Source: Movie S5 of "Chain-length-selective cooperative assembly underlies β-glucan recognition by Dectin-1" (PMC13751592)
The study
The authors use purified, soluble mouse Dectin-1 lectin domain (fused to a protein G B1 domain, made in E. coli) and β-glucan polysaccharides, and study their binding with mass spectrometry, flow-induced dispersion analysis, crosslinking and high-speed atomic force microscopy (HS-AFM). No cells are filmed.

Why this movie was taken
It is a close-up of an individual chain of scleroglucan, a long β-(1→3)-glucan with β-(1→6) glucosyl side chains. Scleroglucan was adsorbed on mica, then Dectin-1 was added (final 0.7 μM) in PBS, pH 7.4, at room temperature; this recording is from a late stage after addition. Single panel, tapping-mode HS-AFM. There is no fluorescent label: the colour scale is topography, normally brighter for higher features. Imaging speed 0.15 s per frame; the printed clock runs from 0.00 to 63.60 s. Scale bar 50 nm.

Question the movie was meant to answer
How is Dectin-1 distributed along a scleroglucan chain, and does that distribution change over time?

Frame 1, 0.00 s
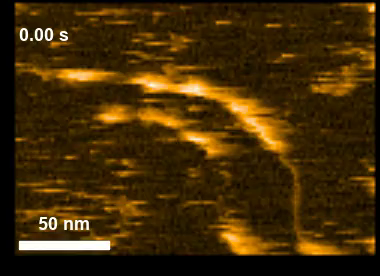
Dectin-1 already appears to be grouped along the glucan, with crowded stretches separated by nearly bare chain. In myeloid cells, this lectin recognises β-(1→3)-glucans in fungal walls, and receptor clustering on particulate glucan drives Syk signalling through its cytoplasmic tail. Here only the soluble lectin domain, fused to GB1, is present, so any grouping must arise without membrane or signalling. Scleroglucan is known to form stiff triple helices whose repeating backbone offers many potential binding sites; the movie tests whether the lectin fills them at random or in groups, and whether occupancy shifts over time.

The main chain bends smoothly across the field, as expected for a stiff polymer. For roughly 150 nm it is thick and tall, with several higher peaks and a brief thinner gap, probably many neighbouring lectin domains. It then narrows abruptly to a thin, low thread about 50 nm long, probably uncovered glucan, before thickening again. A second chain, or part of one, carries similar patches with a barely visible stretch between them. Short streaks on the mica are probably mobile or weakly held protein. Topography cannot count individual lectins, and bundled glucan could also thicken a segment; one frame cannot show whether these boundaries move.

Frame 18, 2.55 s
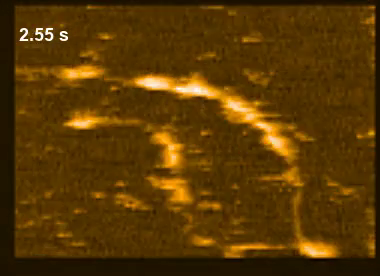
Dectin-1 coverage appears to be creeping into the bare glucan, while most of the crowded stretch on the main chain holds its place. The lower edge of that stretch advances mainly after about 1.3 s, ending in a small, weaker patch, so the thin thread shortens from about 50 to about 35 nm. The lectin patch at its far end stays put, which argues against a simple shift of the whole chain. Lectin domains are probably binding beside occupied sites, or sliding from them; a few frames cannot separate these or prove cooperativity. The short gap farther back along the chain fluctuates without a clear trend.

The second glucan is much less firmly held. Its lower part swings away from the main chain, fades, then reappears as separate patches, with a thin thread now joining the first two. That supports one unevenly coated chain. Its fading is as likely to be chain motion on mica as lectin loss.

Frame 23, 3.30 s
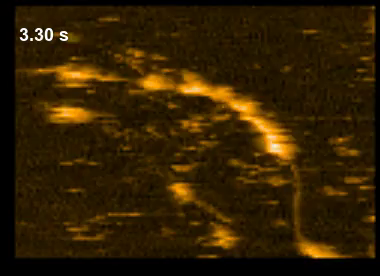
Dectin-1 is consolidating the ground it gained next to its large group, although its outermost patch has gone. The small outlying patch is missing by 2.70 s, one frame later, so its visit was brief. Behind it, however, the last 10 nm or so of the crowded stretch thickens into a bright, compact end by 3.00 s, and the boundary stays about 6 nm beyond where it began. Newcomers against the group are therefore kept while the outlier is not, leaving about 47 nm of thin thread; the patch at its far end also holds. A lectin poorly supported by neighbours would probably leave sooner than those packed within the group. That fits cooperative binding, but the scanning tip could also have knocked the outlier off.

The second glucan remains mobile. Its middle patch breaks up and is lost from view, while two lower patches persist, joined at 3.30 s by a thin thread, probably bare glucan. Clusters therefore seem to stay on a moving chain, though the missing patch could be moving too fast to image. The darker background in the last frame makes heights hard to compare.

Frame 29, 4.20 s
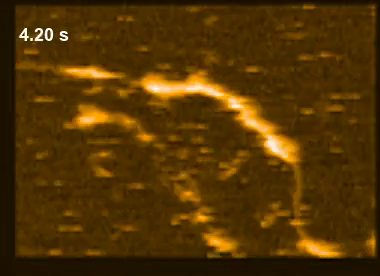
Dectin-1 coverage on the main glucan is holding steady: the crowded stretch keeps its lower boundary, the thread below it stays about 45 nm long, and the patch at its far end persists. A narrow break inside the crowded stretch, still open at 3.45 s, has closed by 3.75 s as lectins bind or shuffle into it, whereas the gap of roughly 20 nm beyond its upper end stays bare. The gap is therefore not simply a flicker of the same kind. A small feature touches the lower thread only at 4.20 s. It may be a lectin making a brief contact, but one scan cannot establish binding.

The second glucan is moving with its lectins still attached. Its upper patch stays nearly in place until 3.90 s, then shifts roughly 10 nm across the mica over two scans. By 4.20 s a tapering tail leads from it to a small patch, and a broken trail continues to the lower patches. This strengthens the single-chain reading and suggests that the middle section had been too mobile to image, rather than stripped of protein. The small patches there could also be new binding, so apparent gaps on this chain are poor evidence of lectin release.

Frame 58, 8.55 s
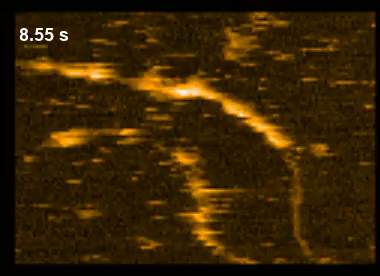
Dectin-1 is now being lost from the lower part of the main glucan, so its groups can dissolve. The far-end patch, stable until 4.95 s, shrinks and is gone by 5.55–5.70 s, while thin glucan remains there. In the same scan, at 5.70 s, a compact patch appears about 20 nm higher on the thread. It keeps its place until 6.45 s and is gone by 6.75 s, so it lasted less than a second. It could be lectins left from the first patch, a group that slid along the chain, or fresh binding.

The crowded stretch holds its edge until about 6.5 s. Its last 15 nm or so then thins and breaks up, looking ragged at 7.80–7.95 s, and by 8.55 s the stretch ends roughly 6 nm farther back, leaving at least 65 nm of thread and a separate fragment beside it. That fragment may be a lectin group coming away, though tip force could have pulled it off. One scan cannot show whether the retreat lasts.

The second glucan swings away and returns with patches still attached; its jagged, nearly continuous lower part fits motion during scanning, rather than clear new binding.

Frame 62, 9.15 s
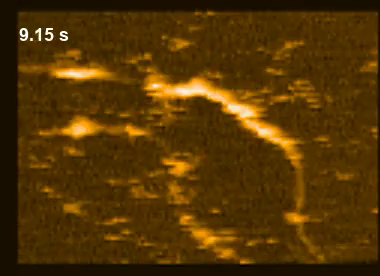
Dectin-1 is withdrawing from the far upper end of the main glucan, beyond the internal gap. Its patch there shortens from both ends over several scans to roughly half its length by 9.00 s, exposing low, thin chain on each side at 9.15 s. Loss from the ends fits weaker hold by lectins with fewer neighbours, although lectins could also have packed inward, and tip force could contribute.

At the lower end, the detached fragment is gone by 8.70 s and the long thread stays largely bare through 9.00 s, so the retreat lasted several scans. At 9.15 s the crowded edge extends down the chain again, and a compact patch appears on the lower thread, probably new binding or a group that slid up from the frame edge. The exposed glucan therefore probably remains bindable.

The second glucan's upper and middle patches line up in one arc at 9.00 s, supporting a single flexible chain whose groups move with it.

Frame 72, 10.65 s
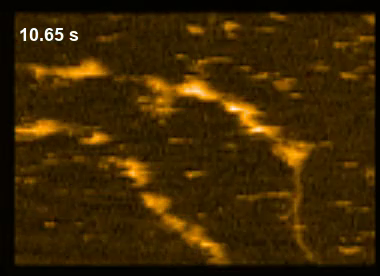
Dectin-1 is holding its large group together while visits outside it stay brief. The compact patch that had appeared on the lower glucan thread is missing in the very next scan, at 9.30 s, returns only as streaks at 9.45–9.60 s and is gone by 9.75 s. The thread then stays bare through 10.35 s, so open glucan alone does not guarantee lasting occupancy. Meanwhile the crowded stretch first slips back by about 10 nm, at 9.30–9.75 s, then recovers that ground in one scan. From 9.90 s it ends in a knob that meets the thread abruptly. Lectins probably rebound or slid back beside the group; such a sharp boundary fits mutual stabilisation by neighbouring lectins, though a local feature of the chain could also hold it.

The patch at the upper end repeatedly lengthens and shortens, so its earlier withdrawal was at least partly reversible and not steady loss.

Between 10.35 and 10.65 s, the upper half of the second glucan shifts roughly 10–15 nm away from the main chain, while its lower end hardly moves. Its patches keep their order and similar spacing, strong support for lectin groups riding on one flexible chain.

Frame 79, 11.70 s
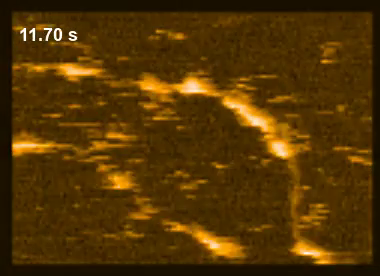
Dectin-1 has reoccupied the far lower end of the main glucan, skipping the bare chain in between. That end is still bare at 10.95 s; a small patch appears there at 11.10 s and lasts through 11.70 s, when it spans roughly 25 nm. The patch's upper boundary and the crowded stretch's edge barely move, arguing against whole-chain drift. Lectins could have bound anew, with early arrivals holding later ones, or a group could have slid in from beyond the view.

About 55 nm of glucan between the groups stays thin. Loose material repeatedly appears beside this thread, touching it at 11.55 s, yet leaves no lasting patch. If this is free lectin, encounter alone does not secure binding. The broad knob ending the crowded stretch has narrowed by 10.80 s, so its sideways bulk was probably transient protein.

The second glucan forms a nearly continuous arc at 11.55 s, then breaks into patches at 11.70 s as its middle shifts, again more consistent with chain motion than lectin loss.

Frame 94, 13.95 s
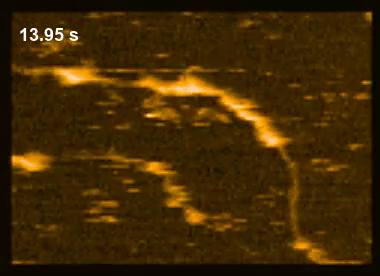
Dectin-1 is filling in its large group on the main glucan without spreading onto the bare chain. Breaks within the crowded stretch fade from 12.00 s, and by 12.90 s lectin coverage is nearly continuous, remaining so at 13.95 s. New lectins may be settling into sites flanked by bound ones, or existing ones packing together; these breaks have closed and reopened before.

The stretch's lower edge meanwhile draws back about 10 nm, within its earlier range, leaving roughly 60 nm of thin glucan. The far-end patch, now almost 3 s old, outlasts the earlier brief visitors but looks slimmer at 13.95 s. A small group can therefore persist, even away from the large one.

The second glucan blurs at 12.45–12.90 s, and even its usually steady upper patch briefly vanishes. By 13.95 s that patch is back, joined by a thin thread to three knots lying closer to the main chain. Chain motion on mica explains this better than stripping and rebinding, though some exchange could be hidden.

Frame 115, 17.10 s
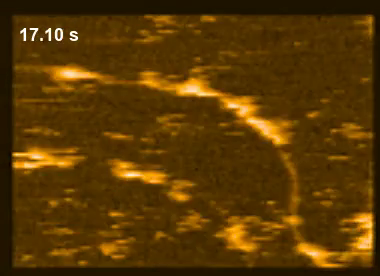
Dectin-1 keeps the same overall pattern on the main glucan, two lasting groups separated by nearly bare chain, but the margin of the large group moves. From about 15.3 s lectin covers roughly 10 nm more of the thread below it, narrowing the open stretch to about 47 nm; by 16.80 s that ground is lost and about 55 nm is bare again. Lectins beside the group thus gained and left within about 1.5 s. The far-end patch, which looked slimmer at 13.95 s, is robust again from 14.40 s and has now lasted about 6 s, so a small group can endure. At 17.10 s a small knob sits on the thread just above it, possibly a newly arrived lectin, but this needs later scans. Breaks in the crowded stretch reopen at 15.00 s and its upper part is thin again at 17.10 s, so the earlier "filling in" was a reversible fluctuation.

The second glucan changes most. Its lower patches trail toward the main chain until about 16.05 s, while its upper patch lengthens from 15.60 s. A compact patch then appears close by, leaving only a short gap where a long thin link had been. Lectins may have bound that link, or the chain may have slid or folded, bringing its groups together; its mobility makes motion at least part of the explanation.

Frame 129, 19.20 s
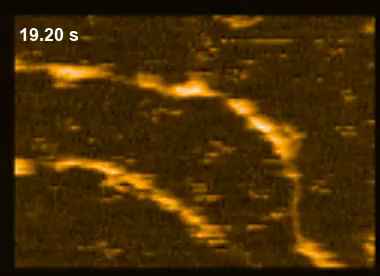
Dectin-1 is edging back onto the bare glucan next to the large group on the main chain, while the two-group pattern holds. The group's lower edge advances roughly 10 nm by 17.40 s, wavers, and at 19.20 s ends in a broad knob with a small separate patch just below. About 35 nm of thread stays thin. Lectins probably arrive or slide in beside bound ones, but earlier outlying patches here vanished within seconds. The knob above the far-end patch is already faint or gone at 17.40 s, so it was no lasting binding, whereas the far-end group has now lasted about 8 s.

The second glucan shows its course again. At 17.40 s a mostly continuous chain links its patches, breaks up, then at 19.20 s becomes a coated arc roughly 100 nm long. That last change takes at most 0.3 s, so the chain probably slowed on the mica and was traced intact, rather than filling with lectin. The loose mass near the main thread at 17.10 s was probably its moving lower end.

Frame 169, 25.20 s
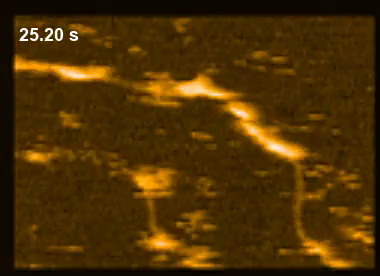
Dectin-1 is exchanging at both edges of the large group on the main glucan while its core holds. At the upper edge, a lectin patch fades and is gone at 21.15 and 22.20 s, widening the internal gap to roughly 35 nm. Protein is back by 23.25 s, probably rebound or slid in, and forms a broad, loose mass by 25.20 s. At the lower edge, small outlying patches come and go, then the group again ends abruptly at about 45–50 nm of thin thread. The far-end group has lasted about 14 s. This supports stable groups with labile margins, though tip force may speed loss.

The second glucan folds downward, swings back as a row of beads by 23.25–24.15 s, then shows two clumps joined by a bare thread about 20 nm long. Another thin stretch near its upper patch at 20.25–21.15 s means the coated arc at 19.20 s either overstated lasting coverage or lost lectin there within about a second.

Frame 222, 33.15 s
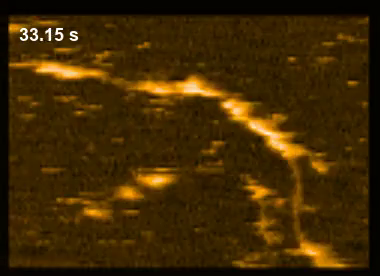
The second glucan swings across the main chain, so the main thread briefly runs beside another strand without having split. Until 31.05 s this second chain lies apart, with its bare link between two lectin clumps. At 31.20 s it has left that place within one scan, and a thin strand bows out on the opposite side of the main thread. At 31.95–32.10 s the path is clear: one thin chain arches from the second glucan's knots to the main thread near the crowded edge, continues beyond it, and crosses back at a compact bead, where a curled tail emerges. By 32.70 s the tail has returned to its own side. The bead may be lectin bridging the chains or simply two stacked strands. By 33.15 s the second glucan shows three beads and a separate beaded segment beside the main thread, with no visible link, so breakage is not excluded.

On the main glucan, a compact Dectin-1 patch sits on the thread just below the crowded edge at 29.10–30.45 s, then leaves before the other chain arrives. At 33.15 s the thread is single and mostly bare, while a lectin-like stub projects from the crowded edge. The far-end group has persisted about 22 s. The loose mass at the upper gap disperses, and a compact coat narrows the gap again by 33.15 s, so that margin remains labile.

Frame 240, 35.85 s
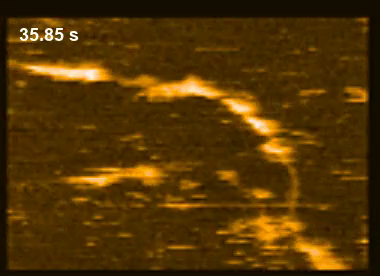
The second glucan is sweeping its Dectin-1-bearing end across the bare thread of the main chain, without leaving lasting lectin there. At 33.60 s a thin link about 40 nm long joins its upper beads to the lower segment, which reaches the main thread. The link reappears by 35.40 s, so breakage, raised in the last note, now looks unlikely. A compact patch sits on the main thread at 34.50 s but is gone by 34.95 s, when a broad mass lies beside it. By 35.85 s that mass touches the thread near the far-end group. Some earlier short-lived "visits" may therefore have been this chain touching rather than free lectin binding.

On the main glucan, lectin is lost again at the upper gap, baring about 40 nm by 34.50 s, and partly returns by 35.85 s. The large group's lower edge barely moves, although a notch opens just behind it, and the far-end group has lasted nearly 25 s.

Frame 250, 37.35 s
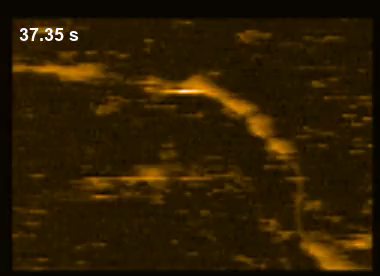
The second glucan has swung clear of the main chain, whose bare thread still holds no lasting Dectin-1. The mass touching near the far-end group at 35.85 s separates, and by 36.60 s it is a beaded arc beside the thread, joined by a faint link to the upper beads. This supports one continuous, unevenly coated chain. A compact patch crosses the main thread at 36.30 s but is gone by 36.60 s; with the second chain so close, either a brief contact or a lectin visit could explain it.

On the main glucan, lectin retreats at the upper gap, leaving roughly 50 nm nearly bare at 36.60 s, then partly returns by 37.05 s. A knob widens the lower edge at 36.90–37.05 s without advancing along the chain, then goes. The far-end group has lasted about 26 s. General dimming at 37.35 s probably reflects height rescaling around one tall streak, so the second chain's fading is not evidence of lectin loss.

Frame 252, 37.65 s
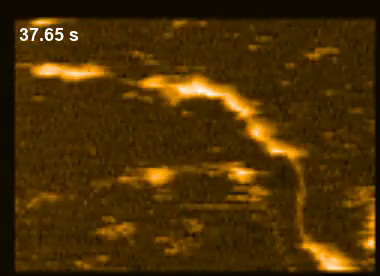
Dectin-1 keeps its two-group pattern on the main glucan, and the bare chain between the groups stays open even with protein-bearing material nearby. From 37.50 s the thread is a clean, continuous line of roughly 50 nm, with no compact patch on it. The crowded stretch stays nearly continuous; at 37.65 s a small sideways projection widens its lower edge, too brief to count as growth. The upper gap widens slightly at 37.50 s, then narrows, consistent with its labile margin. The far-end group has lasted almost 27 s.

The second glucan's two main patches are plain again and sit about 50 nm apart in both later scans, joined by a faint, thin link. Their quick return supports rescaling, not lectin loss, at 37.35 s. The steady spacing suggests that two lectin groups ride on one chain separated by mostly bare glucan, now the same arrangement as on the main chain. Its lower end is only broken streaks, so it is probably still moving.

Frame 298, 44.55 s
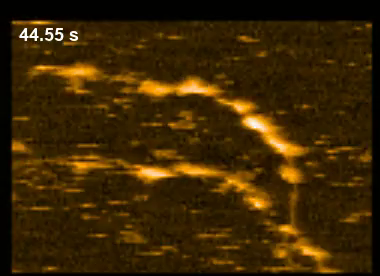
Dectin-1 has gained a longer-lived foothold on the bare glucan of the main chain. A compact patch sits just below the large group from 38.85 s and stays there through 44.55 s, far outlasting earlier visitors, and the bare thread shortens from about 47 to about 33 nm. The patch stays compact, without spreading. A narrow neck still separates patch and group, so lectins probably bound nearby or slid out from the edge, rather than filling every site in order. The far-end group, now about 33 s old, looks slimmer and broken at 44.55 s.

The second glucan appears as a smooth, thin arc at 39.90 s, probably bare because its lower patch is missing. From 40.65 s its tail repeatedly reaches the main thread, and a bead flickers at the contact around 41.25–41.70 s, but the upper patch persists when the tail swings off, so that lectin belongs to the main chain. Much of the second chain's middle is thick by 43.35 s and almost continuously coated at 44.55 s. This is better evidence for lectin rebinding than earlier flickers, although a coated part of the chain could have slid in. The upper margin of the large group continues to lose and regain protein.

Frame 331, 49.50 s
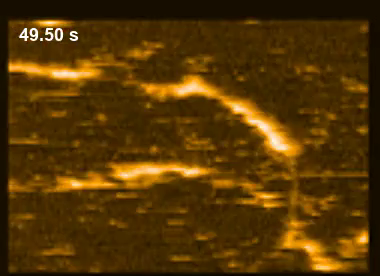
Dectin-1 has lost its foothold on the bare glucan of the main chain, so the patch in the last note was only a longer-lived visitor. It holds beside the large group through 47.55 s, almost 9 s in all, is a remnant at 47.70 s, then is gone by 47.85 s and stays absent. About 40–45 nm of thin thread is open again. Whether it was one lectin or several, it left or slid back into the large group within about two scans; tip force could also have removed it. The group's edge barely moves, and its internal notches smooth over by 49.50 s, from packing or new binding.

The second glucan keeps a thick middle stretch throughout, supporting durable lectin coverage there. Its lower patches approach the main thread at 45.30 and 47.10 s, and at 48.30 s a thin, continuous tail runs onto the main thread just above the far-end group. That group, now about 38 s old, is thick again and reaches a few nanometres farther up the thread, but with the other chain landing there some of the extra bulk may belong to it. Between contacts the tail breaks into streaks, so it is probably moving fast and its coverage cannot be judged.

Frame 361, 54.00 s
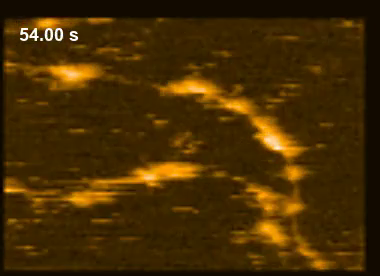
Dectin-1 has settled at two separate spots on the bare glucan of the main chain, turning the open thread into a beaded one. The compact patches appear at 49.65 and 49.80 s and keep nearly fixed positions, roughly 20 nm apart, through 54.00 s, without growing or merging. The upper one occupies about the same place as the earlier visitor of almost 9 s, and the lower one sits where a patch stayed briefly at 5.70–6.45 s, so both stretches may favour rebinding. The lower one first appears as the second glucan's tail reaches the thread, so a chain contact may have delivered or held it; it remains at 53.25 s, when that tail is only broken streaks, which favours lectin on the main chain.

Lectin is meanwhile lost elsewhere. The upper part of the far-end group gives way to thin thread at about 53.10–53.55 s, with some protein left at the edge of the view. It thickens again by 53.85 s just as the second glucan's tail lies against it, so chain movement could contribute to both changes. The upper gap widens to about 35–45 nm as the patch beyond it becomes compact. Lectins could have slid between sites or exchanged with solution. The second glucan's middle group shortens by 53.25 s but persists, with a thin link to its neighbouring patch.

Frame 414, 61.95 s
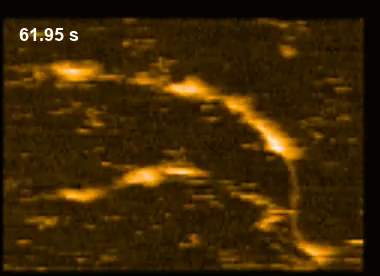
Dectin-1 has left both spots on the bare glucan of the main chain, so "settled" in the last note was too strong. The lower patch is gone by 55.35 s and the upper by 56.70 s, baring about 50 nm of thread. A compact patch returns near the old lower spot at 57.90–59.25 s, then is gone by 60.60 s. The second glucan lies clear of it at 57.90 s, so this is probably lectin bound to the main chain. Repeated use of this spot hints at a favoured site, but without close neighbours lectins seem to hold for only seconds.

The crowded core persists, and the far-end group is now about 51 s old. The upper gap partly fills, reopens and refills, still a labile margin.

The second glucan shows a smooth, thin link between its middle group and lower patches through 59.25 s, good evidence for bare chain between lectin groups. Its tail then blurs and by 61.95 s reaches the main thread.

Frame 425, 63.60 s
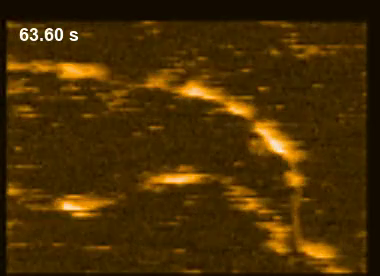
Dectin-1 has returned to the bare glucan just below the large group on the main chain, at about the spot used by the earlier 8-s visitor. The thread is clear at 62.55 s; a compact patch is present by 62.70 s and stays through 63.60 s, leaving roughly 30 nm bare. The second glucan lies well away from it, so lectin probably bound from solution or slid from the crowded edge. Repeated return suggests that neighbouring lectins or local chain structure favour this site, but less than a second cannot show lasting growth.

On the second glucan, the middle group breaks up on the side facing its upper patch from 63.00 s and is shorter by 63.60 s, from lectin loss or chain motion. Its mobile tail repeatedly meets the far-end group, which has lasted about 52 s.

The movie ends with uneven coverage: persistent groups, labile margins and repeatedly visited gaps. This fits cooperative binding without proving it; bundling and tip force remain possible contributors.

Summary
Soluble Dectin-1 lectin domains bind scleroglucan in groups, leaving thin, apparently bare chain between them, and exchange mostly at the margins. With no membrane or signalling present, this pattern must come from lectin, glucan and mica. At 0.00 s a crowded stretch on the main glucan ends abruptly at about 50 nm of thin thread, with another group at the far end. The crowded core stays in place throughout, although breaks within it open and close. Its lower edge wanders over roughly 10–15 nm for the first 20 s, then holds almost still; its upper margin repeatedly loses and regains protein and is thinner after about 17 s than before. The far-end group disappears by 5.70 s, returns at 11.10 s and then persists to the end, apart from a partial loss near 53 s. On the thread between them, compact patches come and go mainly at two spots about 20 nm apart: the upper one at 29.1–30.5, 38.9–47.6, 49.7–56.0 and from 62.7 s, the lower one at 5.7–6.5, 49.8–55.1 and 57.6–60.3 s. The second glucan swings across the mica, carrying lectin groups with it and even crossing the main thread at 31.20–32.55 s, so its coverage is harder to judge.

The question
The movie answers partly. Distribution is fairly clear: Dectin-1 is uneven along the chain, in crowded stretches separated by thin glucan (0.00, 19.20, 37.65 and 63.60 s). It does change, but locally and reversibly. The far-end group is lost and restored, while patches visit the bare thread without filling it, and the pattern at 63.60 s resembles that at 0.00 s. In the paper's companion movie, scleroglucan early after lectin addition is an even, thin thread, which supports reading the thin thread here as bare chain. In other work, this lectin domain oligomerises cooperatively on laminarin, with a Hill coefficient near 3 [PMC7915573]. The grouping fits that, but this movie cannot prove it: lectins cannot be counted, this chain was not recorded without lectin, and tip force or bundled glucan could contribute. The two strands at 31.20–32.55 s are the second glucan crossing over, so they are not evidence of bundling.

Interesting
1. Isolated patches return to the same two spots on the thread, each time compact and similar in size (roughly 8 nm along the chain), appearing and leaving within one or two scans. Each is probably one or a few lectins. Side-chain pattern, a chain defect or, for the upper spot, the nearby group could favour these sites. Confidence: fairly high for recurrence, low for cause. Test: map dwell times along many chains, comparing glucans with different branching and a binding-deficient Dectin-1.

2. Isolated patches last from under 1 s to almost 9 s, while the crowded core persists, as expected if neighbours stabilise each other. The durable far-end group shows that local chain structure may also matter, and it may extend out of view. Confidence: moderate. Test: measure lifetime against patch size at several concentrations and tip forces, with contact-interface mutants.

3. The second glucan's tail repeatedly reaches the main thread, crosses it once, and a patch appeared at one such contact around 50 s. Lectin might transfer between chains or briefly bridge them. Confidence: low, because free lectin could explain it and the same spot was occupied at 5.7 s without such a contact. Test: track labelled lectin between sparse chains after washing out free protein, and compare GB1-free lectin.

